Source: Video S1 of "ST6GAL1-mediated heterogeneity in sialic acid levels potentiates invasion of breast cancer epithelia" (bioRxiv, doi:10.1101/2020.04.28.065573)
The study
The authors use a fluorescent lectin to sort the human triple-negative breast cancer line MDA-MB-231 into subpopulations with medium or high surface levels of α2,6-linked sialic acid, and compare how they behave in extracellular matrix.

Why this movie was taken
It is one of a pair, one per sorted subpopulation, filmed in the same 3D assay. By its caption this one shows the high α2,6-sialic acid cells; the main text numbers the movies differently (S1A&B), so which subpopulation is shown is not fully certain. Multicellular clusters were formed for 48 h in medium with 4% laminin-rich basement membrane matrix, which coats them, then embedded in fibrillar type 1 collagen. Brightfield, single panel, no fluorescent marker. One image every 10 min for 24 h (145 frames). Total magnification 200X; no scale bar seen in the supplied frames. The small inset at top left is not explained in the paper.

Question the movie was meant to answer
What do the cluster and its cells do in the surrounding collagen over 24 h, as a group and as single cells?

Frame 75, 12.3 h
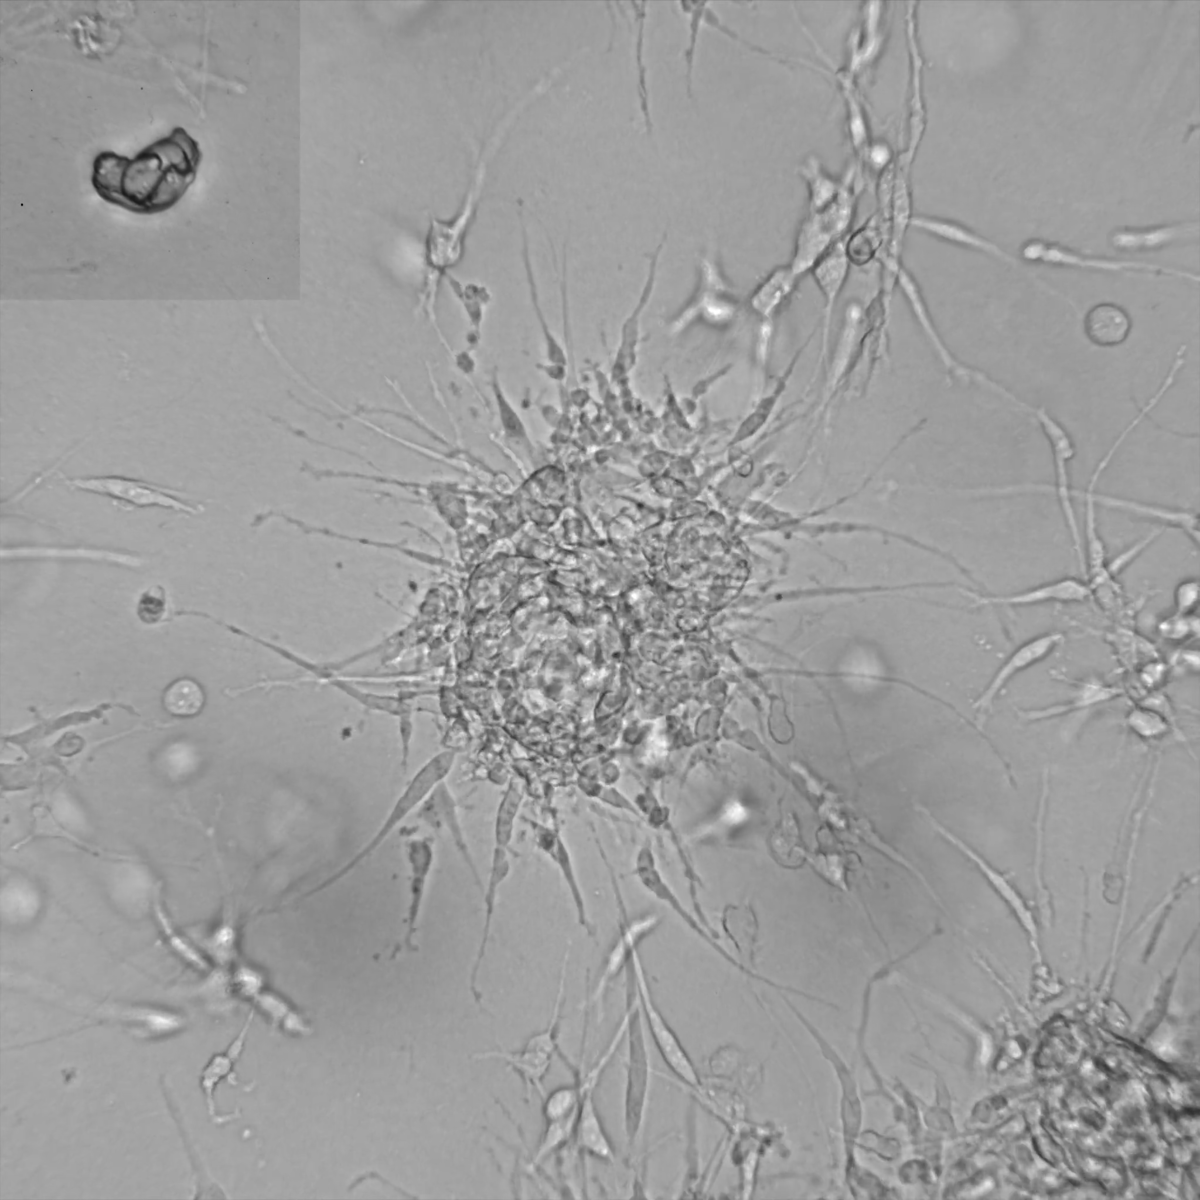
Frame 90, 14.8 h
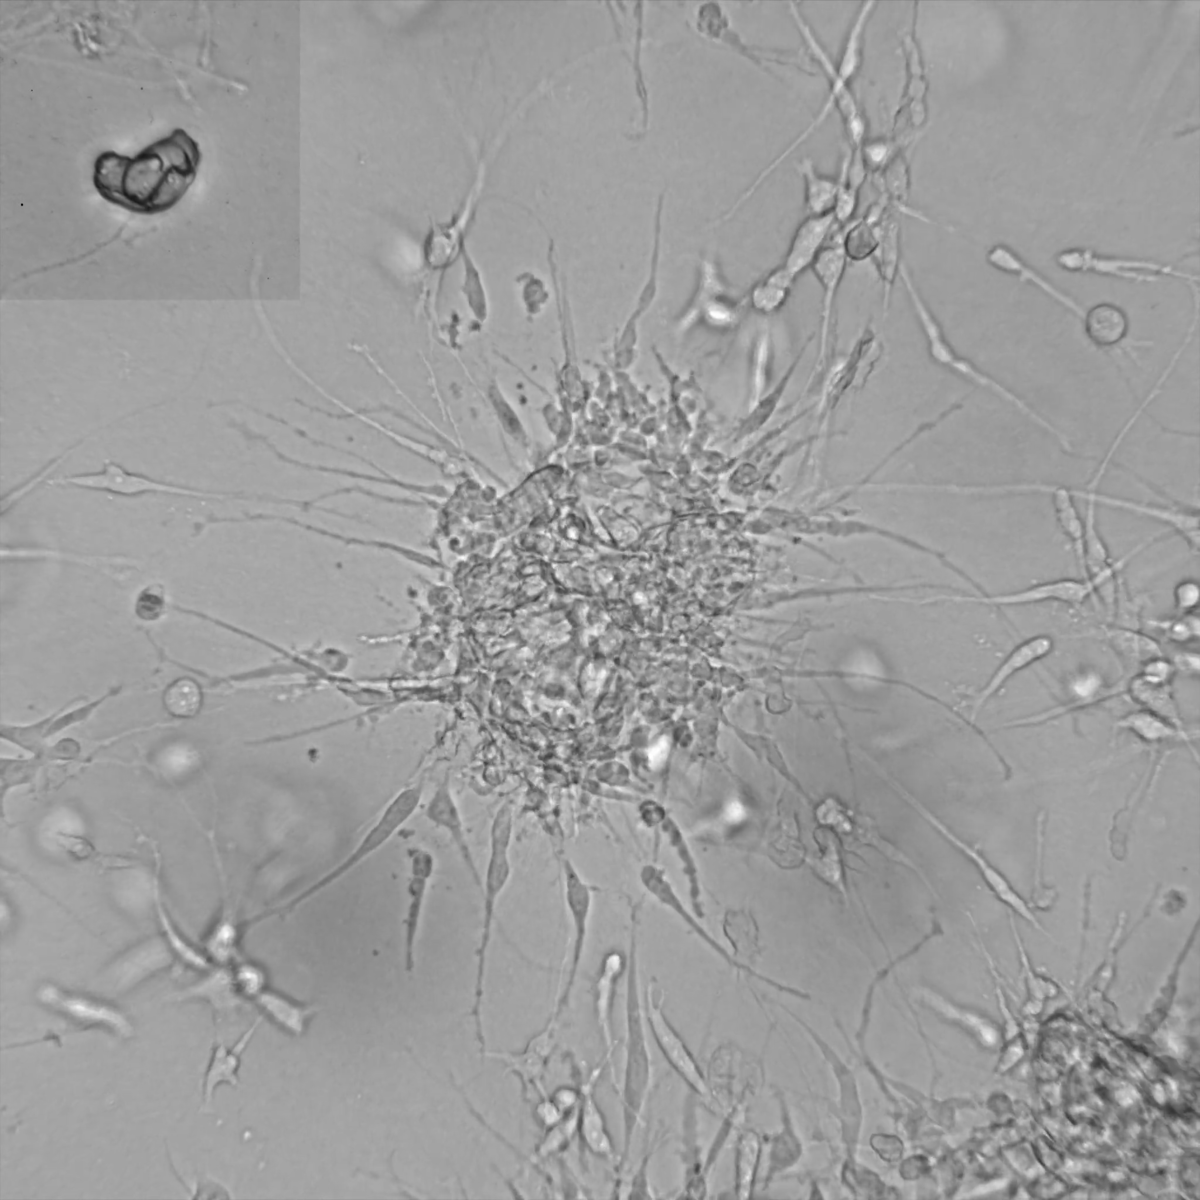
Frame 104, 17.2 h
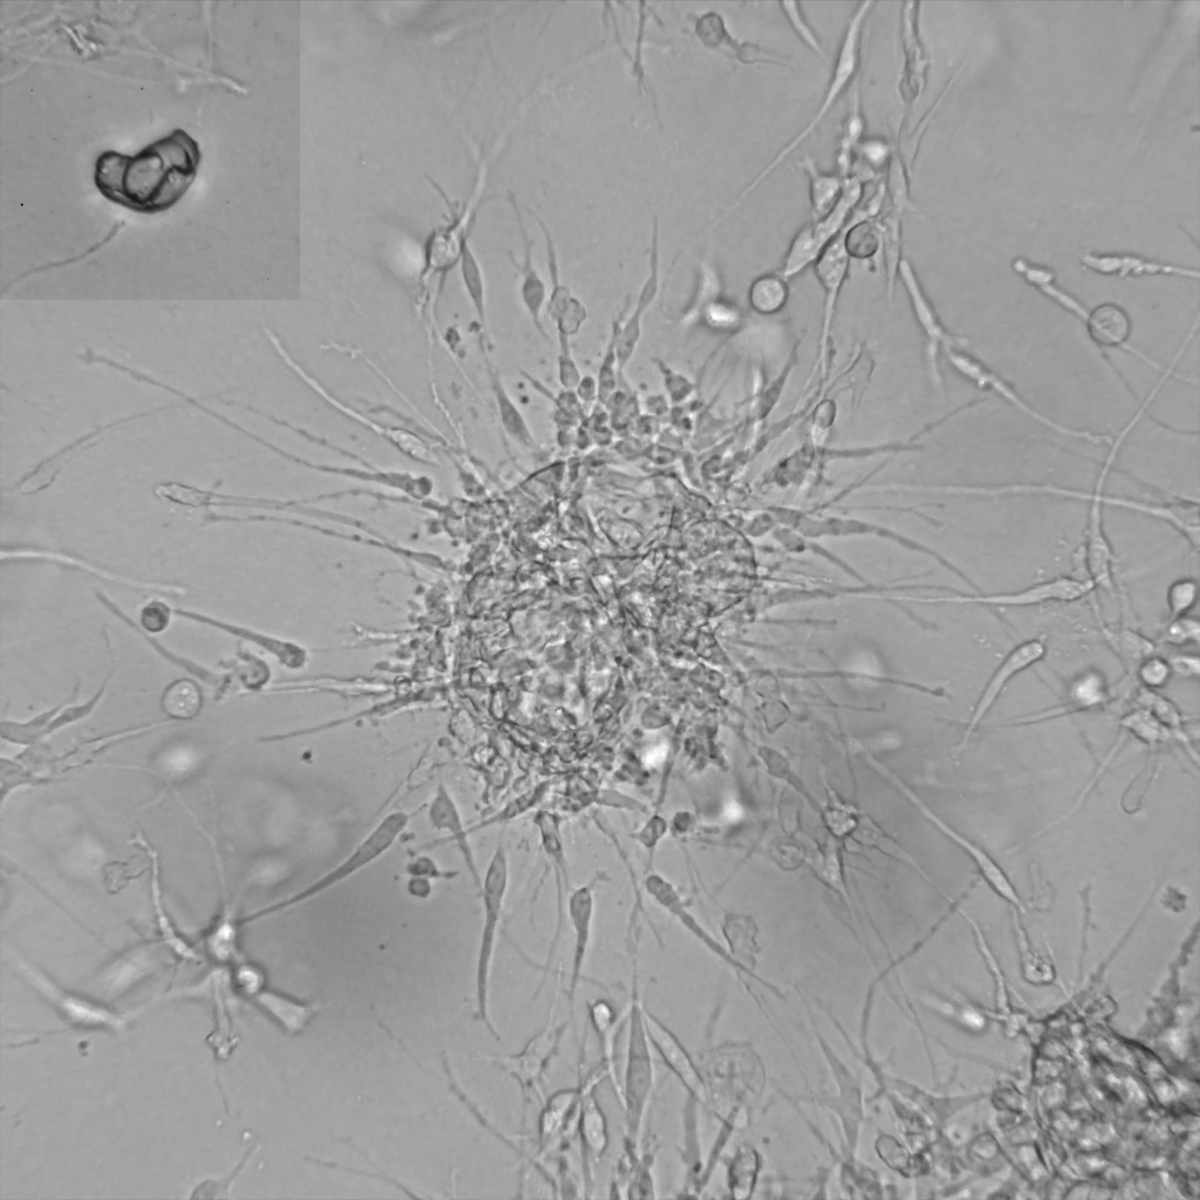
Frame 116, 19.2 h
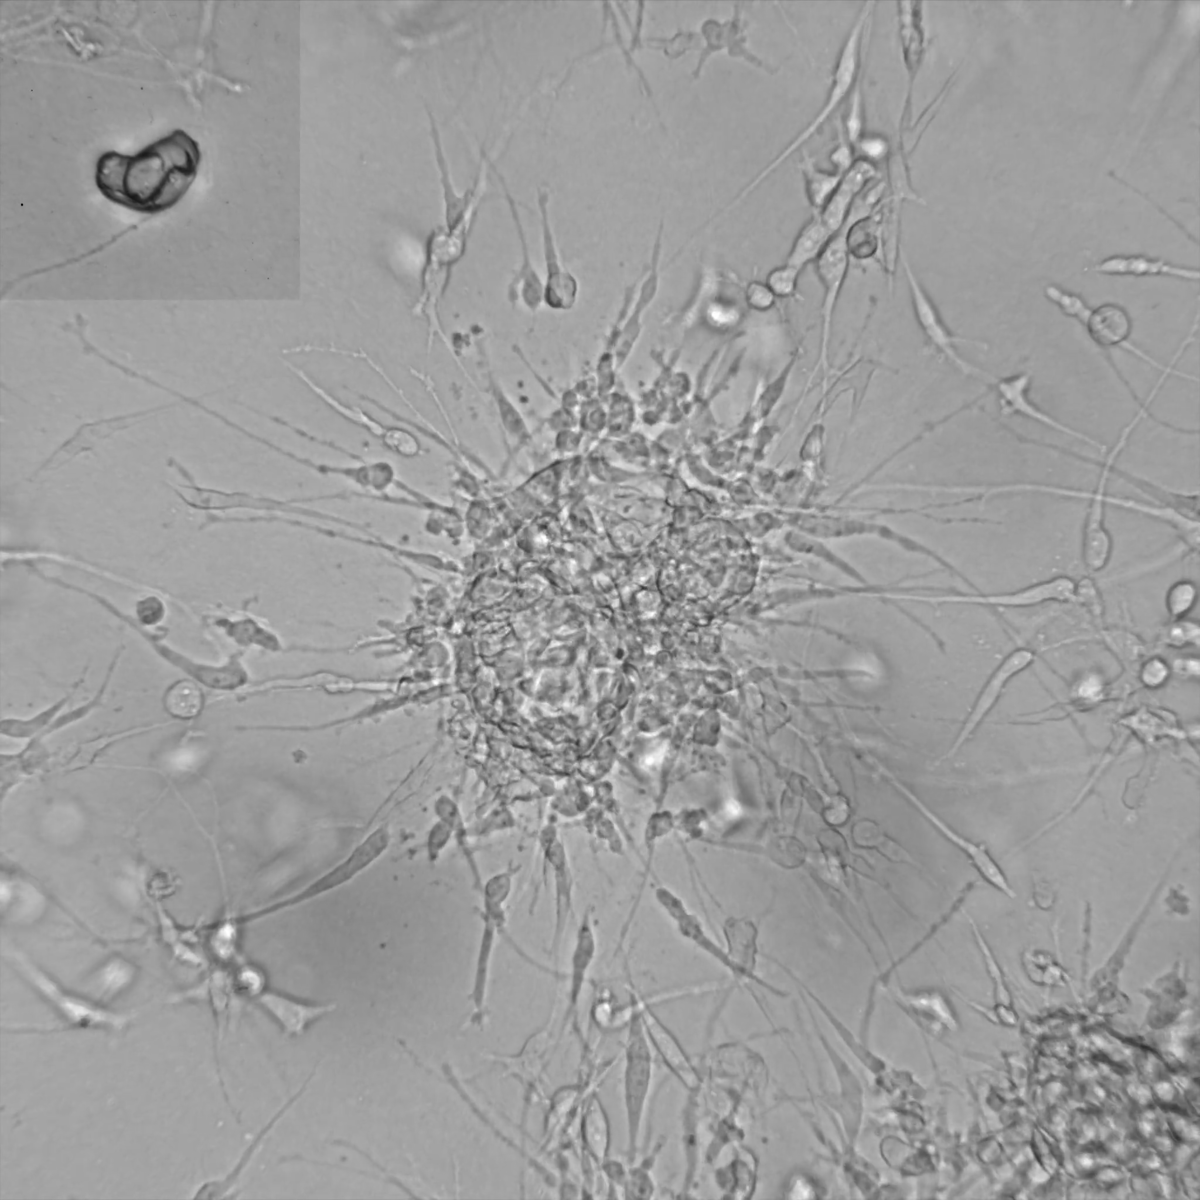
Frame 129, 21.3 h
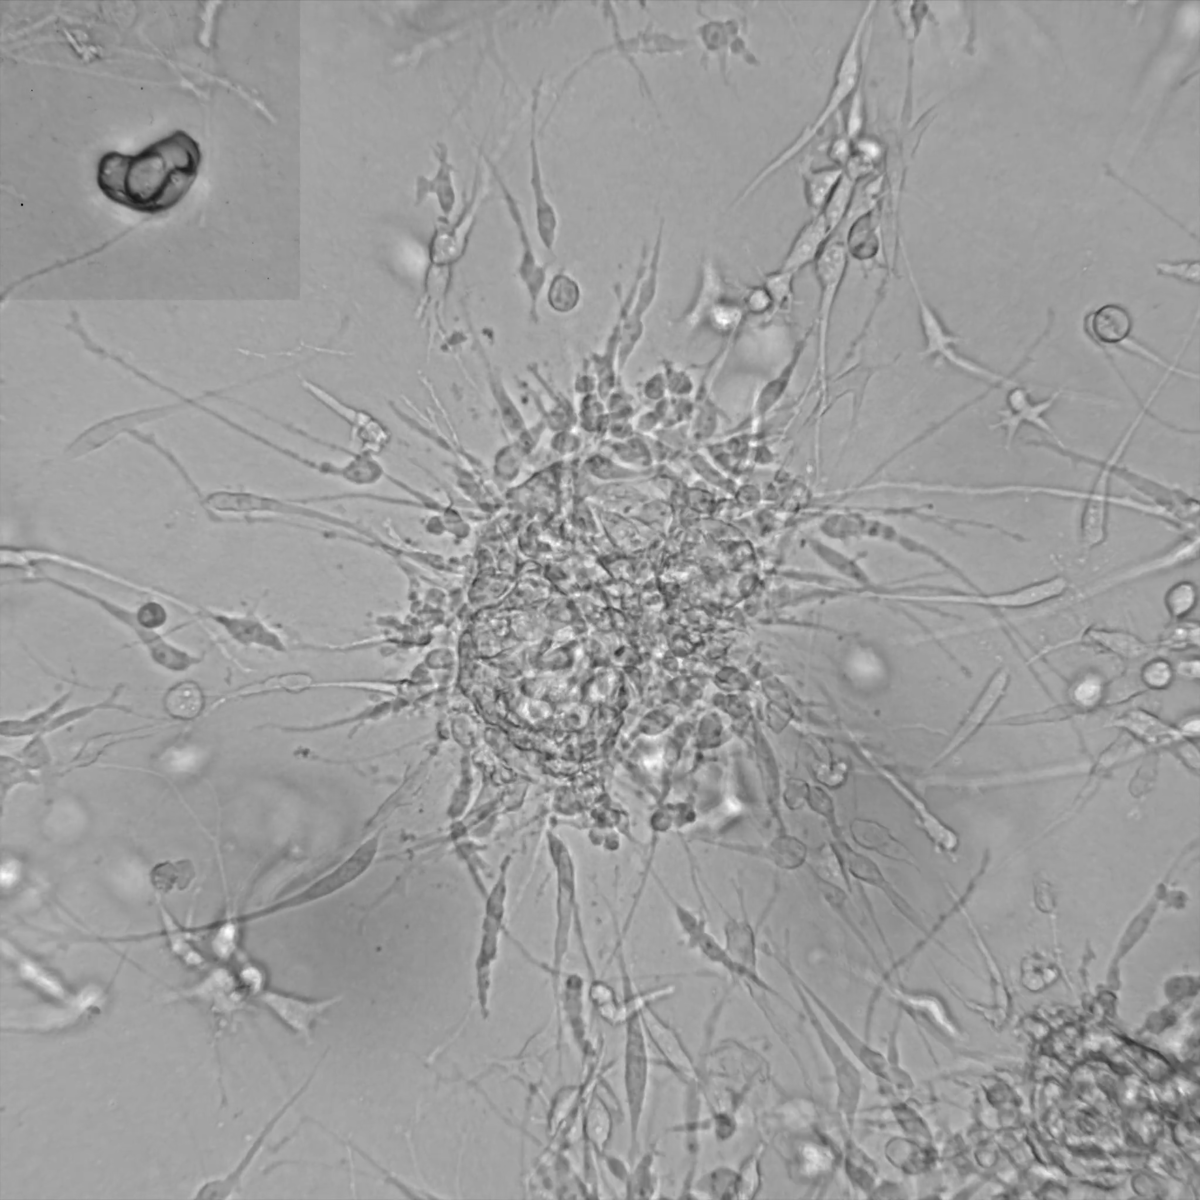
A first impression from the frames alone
A cell that breaks into rounded pieces appears to gather itself and become elongated again. Seen: the cell darkens and becomes beaded, lies in separate rounded pieces at about 16.3-17.2 h, forms a spiky clump by 17.7 h and appears elongated by about 18.5-19.2 h. Known: cells can bleb strongly and recover, and recovery after early apoptotic signalling (anastasis) has been described in other systems. Inference: large reversible blebs still joined to one body fit best. Recovery from early apoptosis is possible but untested. It matters because apparent death scored by shape alone would be wrong.

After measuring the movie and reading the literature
Cell that looks broken up pulls itself together
A breast cancer cell in collagen drew in its long arm, balled up into knobbly lobes that looked like death, then within about an hour became one elongated cell again and moved towards its cluster; of 11 such lobed cells followed by eye in three movies, 5 recovered and 6 had not done so when filming stopped.

What cannot be tested here comes first. There is no death marker, membrane dye, nuclear label or contractility inhibitor, so this report can say what the cell did, not why.

The event is real for this cell. A stellate cell just outside the cluster is a spindle with one long process by 11 h. From about 15 h it draws the process in, becomes a chain of dark lobes, and by 17.3-17.7 h is a ragged rosette about 40 px across. Ten minutes later it is one curved body, then a teardrop with a tail, shifting about 50 px towards the cluster while a debris speck stays put. Frames are registered to half a pixel and none is repeated in this interval. It later rounds again and is lost among neighbours.

Two details of the first reading need correction. The lobes were probably joined, since one dark object large enough to hold them is found at a fixed threshold, but a stricter connection test failed its controls and a gap of a pixel or two is possible. And the long spindle at 18.5-19.2 h is another cell, there all along; it later collapsed into a grape-like cluster and had not recovered when filming stopped.

Of 11 lobed cells followed by eye, 5 recovered: three here, one in S2 and one in S4, isolated in empty gel and followed from rod to lobed ball to spread triangle. Six had not: three here and three in S2. Five of the six turned lobed within about 6 h of the end; one stayed knobby for about 12 h. S3's candidate may be a division. These cells were hand-picked, so 5 of 11 is not a rate, and no link with sialic acid can be drawn.

The plain explanation for the cell in question is a blebbing phase as a living cell retracts and repolarises; its active arms while lobed favour this. Recovery from early apoptosis is possible, as HeLa fragments can coalesce after staurosporine removal, but is untested.

The paper does not appear to discuss it (Fig 5). Fig 3C shows this cell, still elongated, at 12 h; panels marked 18 h and 24 h look like nearly the same late image, so the episode is missing and the 18 h label looks wrong. Reversible blebbing in collagen is published for HT1080, the nearest case, and shape switching for MDA-MB-231. What remains is practical: one brightfield frame cannot tell, for such lobed cells, which will recover.

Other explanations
1. Neighbour moves in and replaces debris (about 4%). For: another cell's process crosses at f102-110. Against: that cell stays separately visible to the right, no pile of pieces remains at the site beyond small specks, and the body changes gradually.
2. Recovery from true early apoptosis, anastasis (about 7%). For: shrinkage, darkening, blebs; 6 of 11 lobed cells do not recover by the end; HeLa fragments can coalesce after a death stimulus is removed. Against: no known stimulus here, active arms throughout. Needs a caspase reporter, which cannot be run.
3. Division (about 2%). For: two round lobes at f104; an S3 cell may divide. Against: a single cell comes out.
4. Focus change or file artefact (about 1-2%). Neighbours stay sharp, drift is negligible, no repeated frame in f66-118.

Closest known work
Nearest: PMC6089916 (opened, passages): HT1080 fibrosarcoma in 3D collagen; amoeboid cells switch between blebby and pseudopodal states and mesenchymal cells bleb temporarily. Same: live, label-free, reversible blebbing in collagen. Differs: cell line, partly RhoA-induced, blebs around a constricted nucleus rather than the whole cell.
PMC6853323 (opened, passages): MDA-MB-231 in collagen switch between round, pseudopodial, adherent and amoeboid forms; very few bleb. Same line and matrix; no whole-cell collapse and recovery in the passages read.
PMC11327030 (opened, passages): MDA-MB-231 rounder with bleb-like extensions at 6 mg/mL collagen; a population shift, not reversal in one cell.
PMC6170572 (opened, passages): anastasis review; HeLa fragments coalesce after staurosporine is removed. Same look; needs a stimulus and its removal.
PMC4807848 (not opened; abstract): rounding cells store excess surface in bleb-like protrusions.
Left as new: only the documented whole-cell example, in untreated MDA-MB-231 leaving a cluster, with mixed fates of look-alike cells.

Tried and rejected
A join-threshold test for whether lobes are connected included nearby specks and a neighbour, and its separated-fragment control gave no consistent answer; only component sizes at a fixed threshold are used, as weak evidence. Overlap tracking merges neighbours from f110. One of two specks tracked (speck B) jumped between two minima and is not used. Replacement by the neighbouring spindle, the reader's refutation, was looked for and not found. No unbiased count of lobed cells was made; the 5 of 11 comes from hand-picked crops. No numerical match of figures to frames.

